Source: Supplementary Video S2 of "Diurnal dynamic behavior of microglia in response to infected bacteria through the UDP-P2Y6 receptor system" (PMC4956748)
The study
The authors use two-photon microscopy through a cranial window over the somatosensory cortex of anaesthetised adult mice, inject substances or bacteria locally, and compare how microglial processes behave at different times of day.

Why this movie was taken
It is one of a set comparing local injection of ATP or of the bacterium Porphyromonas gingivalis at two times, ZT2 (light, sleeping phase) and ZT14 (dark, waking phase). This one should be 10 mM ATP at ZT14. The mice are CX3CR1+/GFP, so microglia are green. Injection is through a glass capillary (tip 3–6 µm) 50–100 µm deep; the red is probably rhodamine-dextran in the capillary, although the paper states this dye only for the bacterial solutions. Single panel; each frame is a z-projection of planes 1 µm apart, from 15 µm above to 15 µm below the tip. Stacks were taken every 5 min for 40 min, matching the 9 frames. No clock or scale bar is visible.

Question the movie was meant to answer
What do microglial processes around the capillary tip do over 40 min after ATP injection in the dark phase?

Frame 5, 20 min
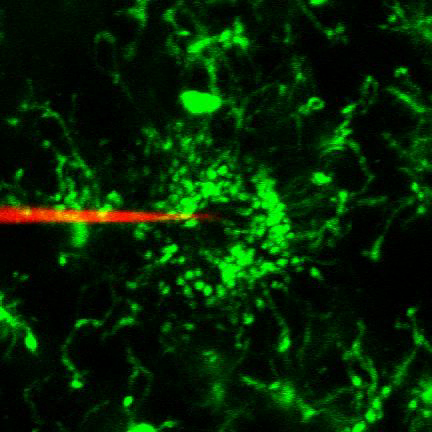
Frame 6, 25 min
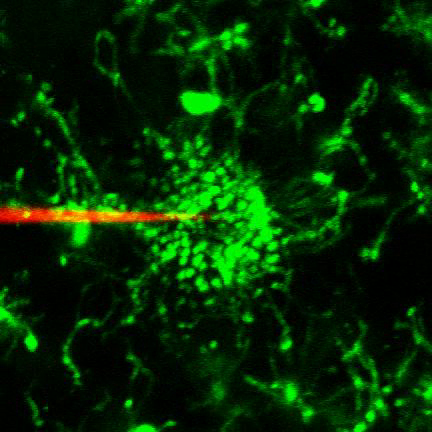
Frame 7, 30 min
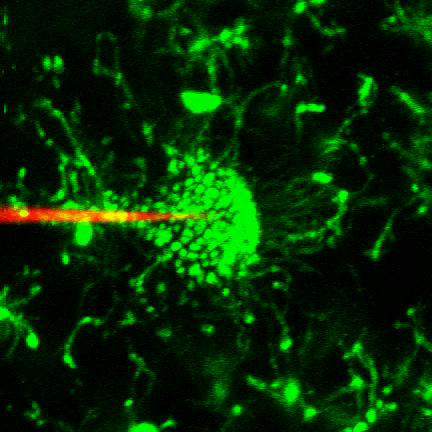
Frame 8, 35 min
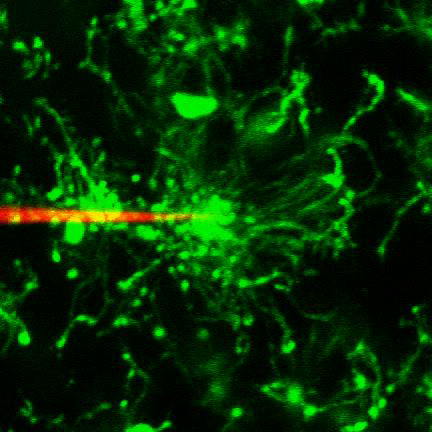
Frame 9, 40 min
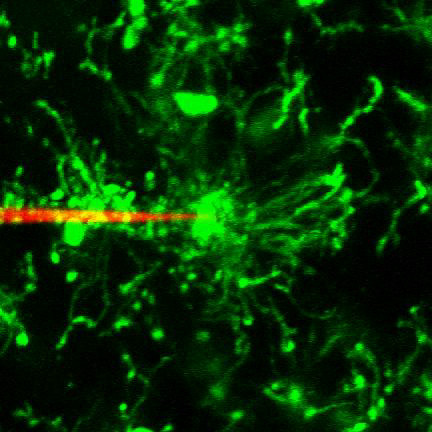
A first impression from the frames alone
The trailing edge also travels inward, so the response looks like a moving band of bulbs that ends in the final clump. The outer edge of the mass ahead moves inward in frames 5, 6 and 7, leaving only thin strands where bulbs had been. The small clump at frame 8 lies roughly where continuing this movement would put it, perhaps somewhat farther in. This favours real translocation of swollen endings as a large part of the 30-35 min collapse, which the notes left open between packing, retraction and depth shift. Inference: bulk cytoplasm and membrane ride in the tips while the shafts stay slender. The depth change at frame 8 still prevents a firm size estimate.

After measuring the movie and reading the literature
Swollen microglial tips close in as a band
After ATP injection, the mass of swollen microglial tips ahead of the capillary draws inward as a band and leaves thin strands behind, but single tips could not be followed and the sudden shrinkage at 35 min coincides with a change in the imaged tissue.

When ATP leaks from a capillary, neighbouring microglia send processes towards it. The first reader proposed that the rear of the process mass also travels inward, so that the response is a moving band of swollen tips.

What could not be shown comes first. Registered, unsaturated stacks are unavailable, and the test for motion of individual bulbs failed: matching the band to rotated or mirrored versions of the next frame gave nearly the same inward shift as the true frame. With steps of about 12 px and bulbs about 8 px apart, single bulbs cannot be followed.

At the level of the population the observation stands, in one sector of one movie. Ahead of the tip, 10 of 11 rays show the outer edge moving inward over frames 5-7, and 9 of 11 over frames 4-7; the edge goes from 82 to 46 px at threshold 100. Frames 4-7 form one stable block, with surroundings correlating at 0.86-0.90 and moving 0-2 px, so drift does not explain it. The median radius of bulb-like peaks falls over frames 4-6 in 27 of 27 detection settings, without loss of count but with a rise in some. Bright area leaves the outer zone and appears inside, and strand-level signal stays. Translocation of swollen endings is the likeliest reading; shrinkage outside with new bulbs inside is not excluded.

The band is not a ring: above the tip only 1 of 11 rays moves inward and 7 of 11 move outward. The clump at 35 min is not confirmation either. Correlation of the surroundings drops to 0.62, tissue shifts apart while the capillary image stays put, and the edge above the tip jumps inward in 11 of 11 rays with no earlier trend. Real motion may contribute, but how much is open. That cytoplasm and membrane ride in the tips is untested.

None of the three other movies repeats it clearly. The ZT2 ATP and ZT2 bacterial movies show partial inward edges, and the ZT14 bacterial movie none. In the paper's ACSF control, injection alone gives almost no response.

The source paper shows the arc and mass at 15 and 30 min and plots a mean that falls after 25 min, without describing a rear edge. The behaviour is known: PMC7769883 describes a ring of processes in coordinated movement converging on an injury, and PMC4424843 tracks bulbous endings moving towards damage. What remains is a rear-edge measurement in one sector, so interest is low.

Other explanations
1. Depth/field shift. Frames 4-7: about 5%; surroundings correlate 0.86-0.90 and strands move 0-2 px. Frame 8: substantial contributor, about 75%; three correlation blocks (1-3, 4-7, 8-9), surroundings shift apart, 11 of 11 above-tip rays jump. Against at frame 8: the clump persists in frame 9, and tissue displacement could accompany real compaction.
2. Outer bulbs shrink or retract while new ones form inside (about 18%). For: steps of 12 px exceed bulb spacing of about 8 px, null matching, counts that rise with some settings. Against: orderly movement of both edges, strands left in place, similar count.
3. Packing only, outer bulbs stationary. Poor ahead (10 of 11 rays inward); fits above the tip (1 of 11 inward, 7 of 11 outward).
4. Bleaching or scaling. Not the cause in frames 4-7, where mean signal does not fall overall; frame 8 has 0.06% saturated pixels against 0.66% in frame 7, so its size depends on scale.

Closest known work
Nearest: PMC7769883 (opened): laser injury and ATP puff, optical-flow velocities; "coordinated movement of a ring of microglial processes converging on the injury", and in vivo an initial wave from within about 45 µm converging in about 20-30 min. Same: inward-moving ring ending at a core. Differs: in vivo source is laser injury (ATP puff in slices); no rear edge or bulb count in the passages read. Left as new: only a rear-edge measurement in one sector of one in vivo ATP movie.
PMC4424843 (opened): bulbous endings thicken, spread to a laser injury and are tracked. Same: travelling swollen tips. Differs: no population band.
PMC5783715 (opened): converging process front by sector towards ATP or damage. Differs: front only.
PMC6916289, PMC4786684: abstracts only, P2Y12-directed motility.

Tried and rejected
Block matching as proof of individual bulb motion: rejected, since rotated and mirrored controls gave similar inward shifts. The exact 24/24/24 count as conservation: weakened, settings-dependent. Whole-ring reading: rejected, up 1 of 11 and behind 1 of 8 inward. Frame 8 as an extrapolation test: rejected. GFP sum as volume: weak (saturation, projection). Edge tracking ahead in S3 and in S4: too noisy.

